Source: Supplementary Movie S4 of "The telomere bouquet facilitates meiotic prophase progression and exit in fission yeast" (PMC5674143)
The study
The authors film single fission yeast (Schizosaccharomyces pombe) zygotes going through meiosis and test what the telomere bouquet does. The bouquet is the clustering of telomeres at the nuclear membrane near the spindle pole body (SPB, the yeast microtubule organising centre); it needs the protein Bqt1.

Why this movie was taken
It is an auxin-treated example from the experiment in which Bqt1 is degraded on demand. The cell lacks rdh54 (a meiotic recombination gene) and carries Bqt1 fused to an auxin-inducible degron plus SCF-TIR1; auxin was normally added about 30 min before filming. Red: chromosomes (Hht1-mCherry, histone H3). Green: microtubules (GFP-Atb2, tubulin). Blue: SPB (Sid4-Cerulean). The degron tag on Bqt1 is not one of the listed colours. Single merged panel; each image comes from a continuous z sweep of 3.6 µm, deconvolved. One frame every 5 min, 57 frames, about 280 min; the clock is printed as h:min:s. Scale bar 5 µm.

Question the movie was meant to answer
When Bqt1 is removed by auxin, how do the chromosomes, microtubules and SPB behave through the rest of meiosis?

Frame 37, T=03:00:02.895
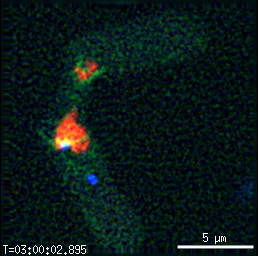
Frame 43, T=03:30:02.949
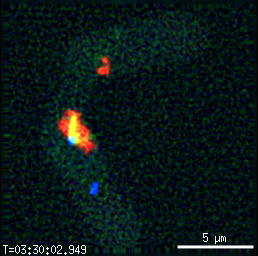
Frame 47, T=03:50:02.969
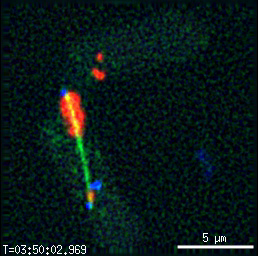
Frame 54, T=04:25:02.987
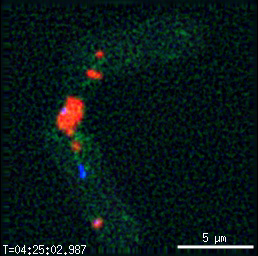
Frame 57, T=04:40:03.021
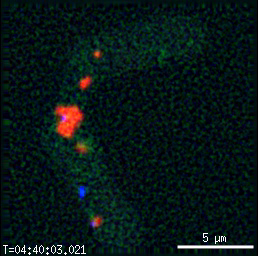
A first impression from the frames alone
A monopolar array becomes bipolar by splitting the single nuclear SPB, with the second SPB still outside. Seen: from 3:05 to 3:30 tubulin fans from one Sid4 body in the chromatin. At 3:35 a second Sid4 focus appears at the far end of a bundle about 1.5 µm long, and the poles then move apart. The outer Sid4 body stays visible and separate throughout, so it is not the new pole. Established: bouquet loss is known to impair SPB insertion and spindle formation. Inference: one nuclear SPB can supply both poles, either as a late rescue of meiosis I or because its halves were licensed for meiosis II after meiosis I failed. This is a route to bipolarity that SPB insertion failure alone does not predict.

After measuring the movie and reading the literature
One spindle pole body splits into both poles
After the telomere bouquet is removed, one of the two yeast spindle pole bodies drifts away and the one left on the chromosomes later splits to make both ends of a spindle, which the paper's own Figure 8b legend already states.

What cannot be settled comes first: nothing in this movie marks the meiotic stage, so why the nuclear SPB splits is untested. That it splits is real, and the paper already says so.

In this auxin-treated zygote the spindle pole body (SPB) resolves into two at 2:40. One stays on the chromatin; the other drifts off, reaching 2.87 µm by 2:55. Nuclear tubulin gathers only at the chromatin-bound body, as a V-shaped monopolar fan. At 3:35 a second Sid4 focus caps the far end of the bundle, 1.50 µm away, and the poles reach 5.10 µm by 3:45. The outer SPB stays visible, 2.93 µm from the new pole and undimmed, though Sid4 is saturated. The first reader's observation holds, with one limit: a pair closer than about 0.3 µm may have existed before 3:35, and a fit favours one at 2:55.

My preferred reading (inference, about 70%) is that meiosis II has begun. The wait from first to second SPB separation is 55 min here, 50 min in untreated S1, 65-70 min in untreated S3 and 50-55 min in auxin-treated S5, one cell each. S5 behaves alike: its first spindle pushes one SPB away and disassembles, then the chromatin-bound SPB builds a second spindle. So 2 of 2 auxin-treated cells with labelled microtubules show it, but these are chosen examples. Against this reading, S4 shows no tubulin gap between the stages, so a late rescue of meiosis I remains possible. The first reader offered both options. If SPBs double again before meiosis II, one nuclear SPB supplying both poles is expected, so calling it an unpredicted route is weak.

The Figure 8b legend describes this cell: one SPB 'dislodges and another SPB divides and establishes a bipolar spindle at the 225 min time point', with the Sid4 row showing it. Figure 8c reports the second spindle in S5. The nearest other paper I opened reports spindles with an SPB at one or neither pole, without following a remaining SPB further in the passages read.

Little is left. The dislodged SPB also doubles without making a spindle, in 2 of 2 cells. It precedes the nuclear SPB by 25 min in S4 but follows it by one frame in S5, so I claim no order. Aberrant SPBs give several foci elsewhere in this paper, so fragmentation remains open.

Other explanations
1. Late rescue of meiosis I by splitting of the nuclear SPB, about 25%. For: tubulin array continuous 3:00-3:45; only one bipolar spindle seen. Against: the partner SPB had already separated, so the inner body needs a further duplication; control-like timing.
2. Outer SPB or a piece of it re-enters as the new pole, about 3%. Against: 2.93 µm away at 3:35 with unchanged signal. A small transfer between 5-min frames cannot be fully excluded.
3. Two inner SPBs already present but overlapping from about 2:55: not exclusive with the above, and expected if duplication precedes splitting. For: fit at 2:55. Untestable at this resolution.
4. Fragmentation of an aberrant SPB, as the paper reports in other cells: under 5% for the inner body, since both products cap one straight elongating spindle; perhaps 35% for the outer doublet.
5. Display or bleed-through artefact, about 1%: both poles are compact foci that persist and move.

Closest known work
PMC5674143 (source, opened): the same cell and event in the Figure 8b legend; it does not assign the division to meiosis I or II. Nearest other paper: PMC5017736 (opened at passages), clustering-defective fission yeast with spindles having an SPB at one pole or none and SPBs detached from the nucleus; same SPB loss, but the passages read do not follow a remaining SPB into a second spindle. PMC8435293 (abstract only): self-assembled meiotic arrays when SPB contribution is blocked; differs because both poles here carry Sid4. PMC5981266 (abstract only): review of SPB duplication and insertion. Left as new: only the stage timing and the outer doublet, both small and inferred.

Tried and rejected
Claim that the outer SPB doubles before the inner one: dropped, true in 1 of 2 (S4), reversed by one frame in S5. Test for a resolvable inner pair before 3:35: not clean; two-spot fit favoured at 2:55. Tubulin drop marking a meiosis I to II gap in S4: none. Sid4 conservation as proof of no transfer: outer unchanged, but saturated. The two-spot fit on S1 failed on a script error, so S1 times are by eye from the blue channel. In S3 only one of the two nuclei's SPBs clearly resolves in projection by 3:20. Seven searches found no other paper on one remaining SPB supplying both poles after a monopolar meiosis I.

